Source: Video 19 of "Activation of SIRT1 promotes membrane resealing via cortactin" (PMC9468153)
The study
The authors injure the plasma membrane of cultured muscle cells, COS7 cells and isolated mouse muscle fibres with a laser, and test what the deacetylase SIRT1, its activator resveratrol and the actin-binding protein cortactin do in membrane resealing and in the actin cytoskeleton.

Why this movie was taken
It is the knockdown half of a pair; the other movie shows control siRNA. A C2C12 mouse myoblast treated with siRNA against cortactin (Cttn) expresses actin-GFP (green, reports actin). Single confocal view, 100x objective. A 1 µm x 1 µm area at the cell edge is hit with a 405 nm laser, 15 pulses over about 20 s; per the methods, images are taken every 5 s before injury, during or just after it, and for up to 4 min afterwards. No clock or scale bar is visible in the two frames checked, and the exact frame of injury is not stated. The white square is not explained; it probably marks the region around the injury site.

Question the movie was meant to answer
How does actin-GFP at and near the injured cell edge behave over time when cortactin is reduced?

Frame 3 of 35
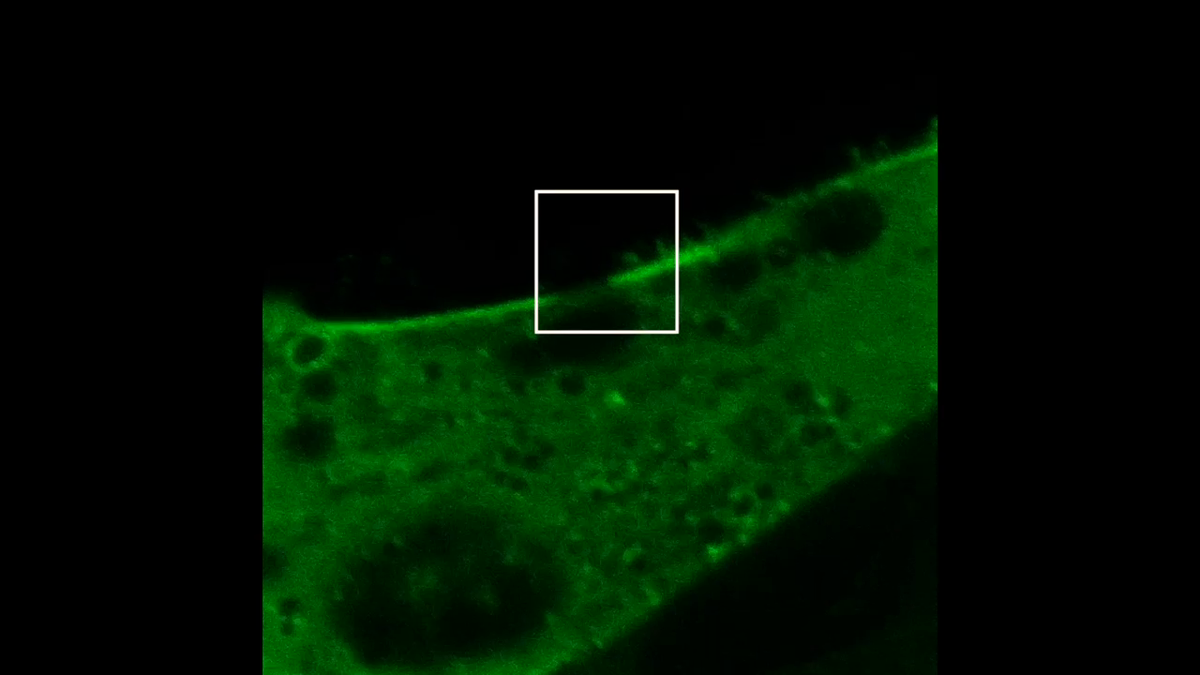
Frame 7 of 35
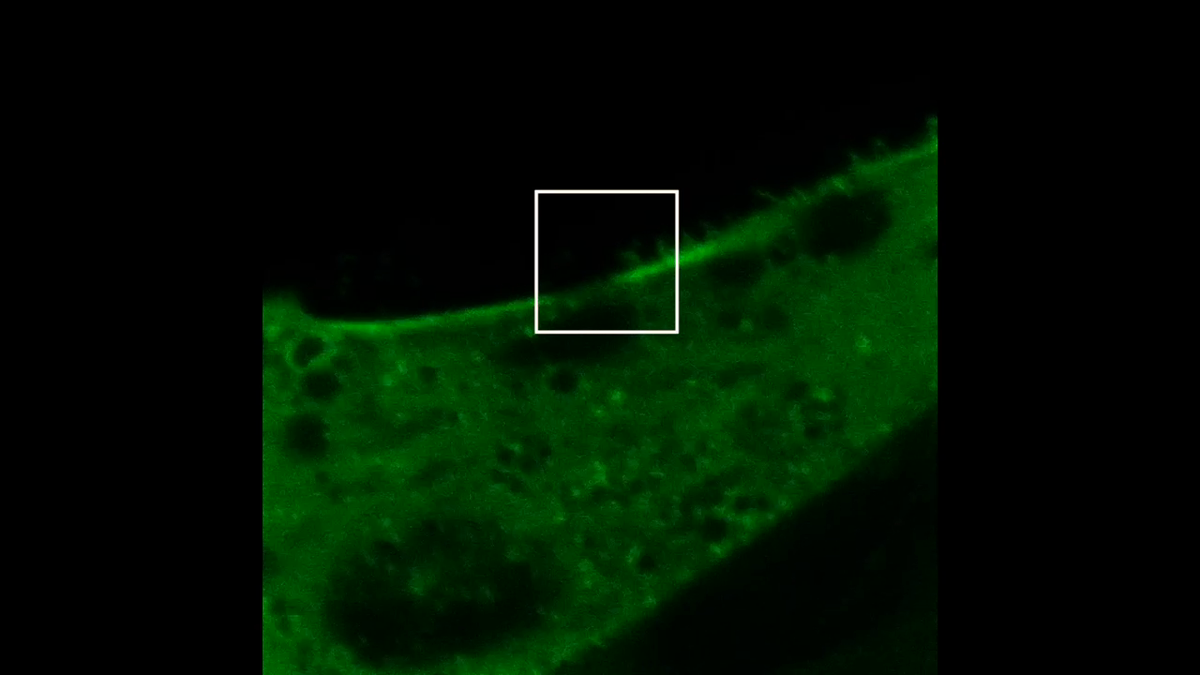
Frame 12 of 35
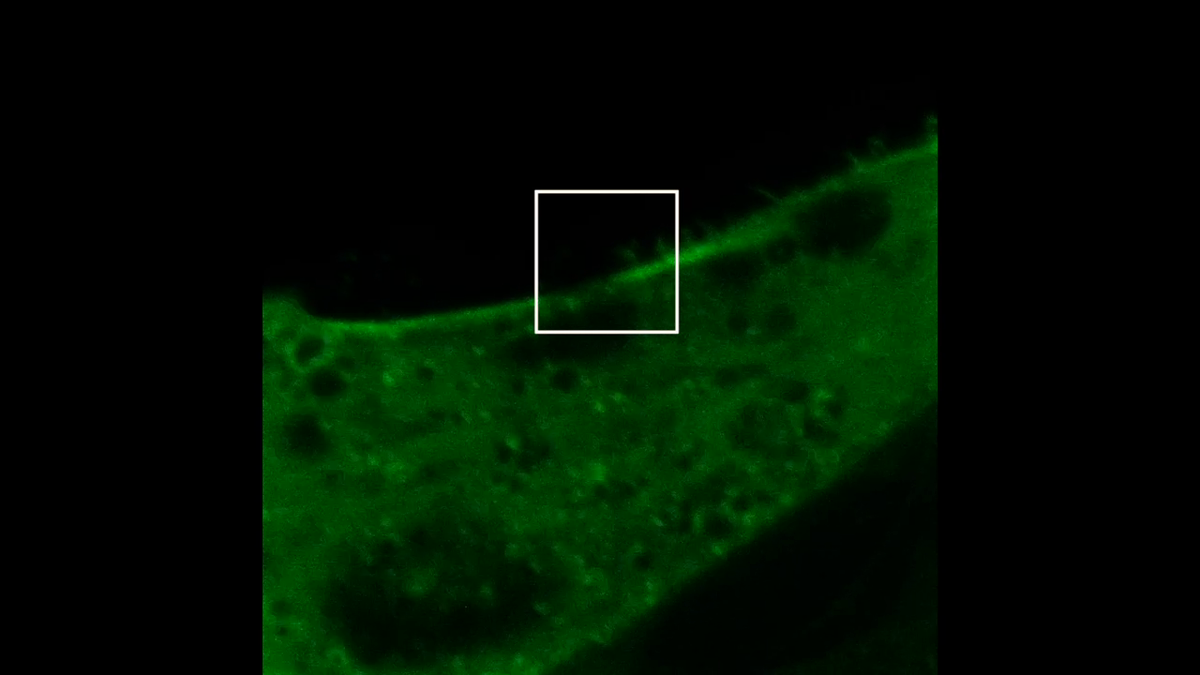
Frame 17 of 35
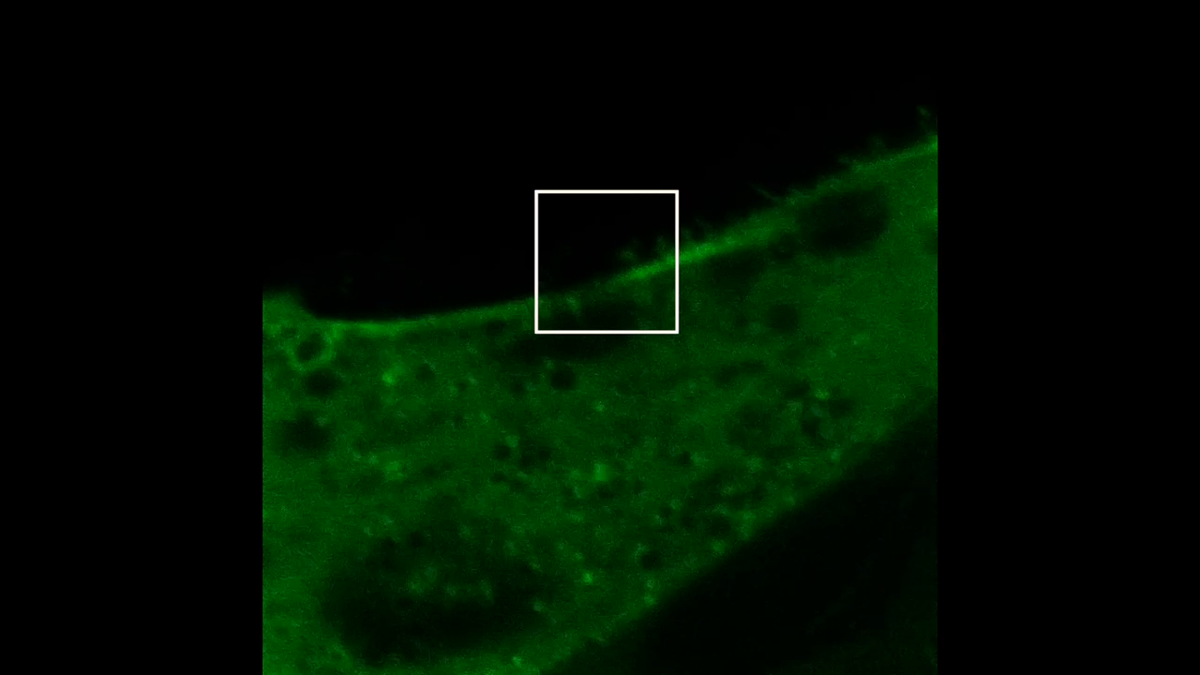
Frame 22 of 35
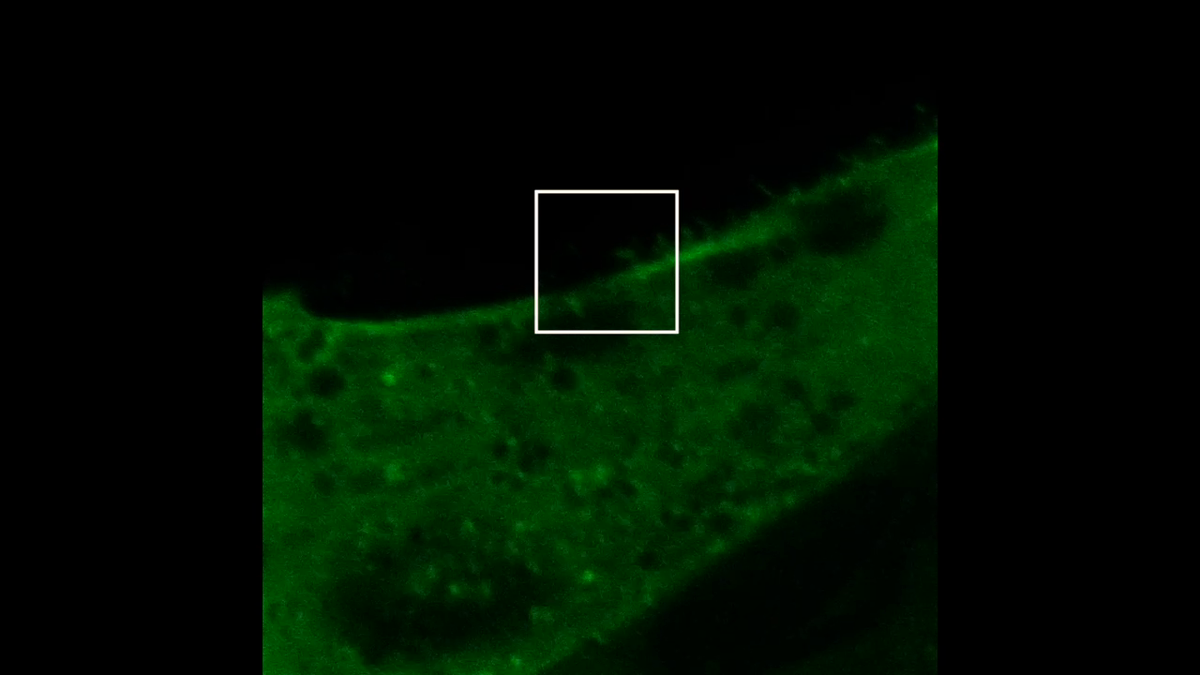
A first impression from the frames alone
The cut cable erodes from its ends instead of recoiling, and more on one side. Seen: the gap opens by frame 3 without the ends springing apart. It then widens slowly to about one and a half times its initial width, mainly because the spike-bearing stump fades back, while neighbouring spikes keep their bases. Known: a severed tense cable normally recoils within seconds and then stops. Inference: slow, one-sided widening with a fixed membrane suggests filament loss from a free end that is not stabilised, or a wound-centred severing or calcium signal outlasting the pulses. In the companion control, as recorded in the summary, the gap does not widen, so low cortactin might leave cut ends unprotected. Bleaching and the apparent focus drift could contribute.

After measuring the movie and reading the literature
Laser-cut actin cable gap slowly widens
The gap a laser leaves in a muscle cell's edge actin cable seems to grow by half, but here graded fading can explain most of that, and one control cell widened just as much, so low cortactin need not be the cause.

Tests that came out against the claim, or could not be run, come first. Holding both cut ends fixed and applying only the fade measured along each stump reproduces the right-side movement in this movie: predicted gap 83 and 98 px at frames 21 and 29, against about 86-90 px observed. No bleach-only control, z-stack or second knockdown cell is available.

What is seen: when a laser wounds the edge of a C2C12 myoblast it also cuts, or blanks, the actin bundle under the membrane. In this one knockdown cell the half-height gap grows from 62-63 px to 95-96 px; the spike-bearing side moves about 22 px, the other about 11 px. Neighbouring spikes keep their place. But the right front blurs, the whole cable fades on both sides, the edge beyond the bundle brightens, and the optical section changes: the nucleus goes from 0.22 to 0.52 of cytoplasm and haze doubles. The fade is steeper towards the cut. That gradient could be real actin loss or a tilted bundle leaving focus; one plane and one colour cannot say. About 10 px on the left remains beyond the null. Lack of recoil cannot be judged, because all pulses fall between frames 2 and 3.

The cortactin reading is not supported. The paired control (Video 18) has no single cable and fills from the centre, so it cannot test end stability. Of five other movies opened, one widens clearly, and it is a control-siRNA cell (Video 15, identity inferred from Fig 3d): 60 to 93 px, sharp fronts, little drift, where the same null predicts no widening. The DMSO cell widens 13%, mainly on one side, and the Sirt1-siRNA cell 8%, within its noise; resveratrol refills. The paper's own Fig S5 shows a cut cable refilling by 150 s. So widening is an occasional outcome, not a rule.

In Video 15 the slowing course and a 6-8 px left-stump shift leave slow elastic retraction as open as filament loss. The mechanism is untested.

The paper shows the gaps and plots actin inside a 2 um semicircle, which recovers less after knockdown (Fig 4d), but reports no gap width or end movement in the parts I read. Calcium-driven actin loss around wounds (PMC8509258, opened) and retraction of laser-cut stress fibres (PMC4559901, abstract only) cover the likely causes. What is left is slow widening of a cut edge bundle in one control cell, perhaps two cells: an ordinary, low-interest result.

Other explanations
1. Real end loss (depolymerisation) in MAIN (about 0.25). For: excess tip fade, left residual of 10 px, widening beyond the null in Video 15. Against: right side needs no moving end.
2. Slow viscoelastic retraction (about 0.2 in MAIN, more likely in Video 15). For: Video 15 decelerates (60, 65, 74, 78, 82, 85, 91, 89, 94, 93 px), left-stump texture shifts 6-8 px away from the cut. Against: right-stump texture there moves 1-2 px while its front moves 14-15; MAIN stump nearly fixed to frame 13. The last 10-20 px cannot be tracked.
3. Cortactin loss leaves ends unprotected (about 0.05). For: paired control does not widen visibly. Against: it has no single cable; Video 15 control widens equally; knockdown about 50%; 1 knockdown cell.
4. Wound calcium/calpain disassembly as the cause of any real loss (about 0.25): established for wounds, no calcium readout here.
5. Monomer exchange into a bleached gap (below 0.05): should fill, not widen.

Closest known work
Nearest opened besides the source: PMC8509258 (review, passages): calcium entry depolymerises cortical actin at wounds through calpain before repolymerisation. Same: local loss of actin at a wound. Left as new: only the slow widening of a cut edge bundle, clear in 1 control cell.
PMC9468153 (source, opened): same cells and gaps; measures intensity, not end position.
Abstract openings only: PMC4559901 (viscoelastic retraction of laser-cut stress fibres; femtosecond cut, myosin isoforms); PMC5140269 (calcium-mediated actin reset, whole-cell); PMC6636100 (F-actin enrichment at HeLa wounds).

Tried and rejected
- Fixed-end fading null: went against a moving right end in MAIN; supported real widening in Video 15.
- My earlier argument that dimming cannot move a relative front holds only for uniform dimming; dropped.
- Global phase correlation locked to the static border; replaced by patch matching.
- Outward-walking tracker locked onto puncta in MAIN (0.81-0.86); the false 65-69 px gaps in frames 33-35 of a check have the same cause; inward tracker used.
- Sigmoid fits failed on the left throughout and on the right late.
- Late texture shifts in MAIN, Videos 9 and 16 were unstable and not used.
- Cannot be run: bleach-only control, z-stack, more cells per condition, paired cable-bearing control.

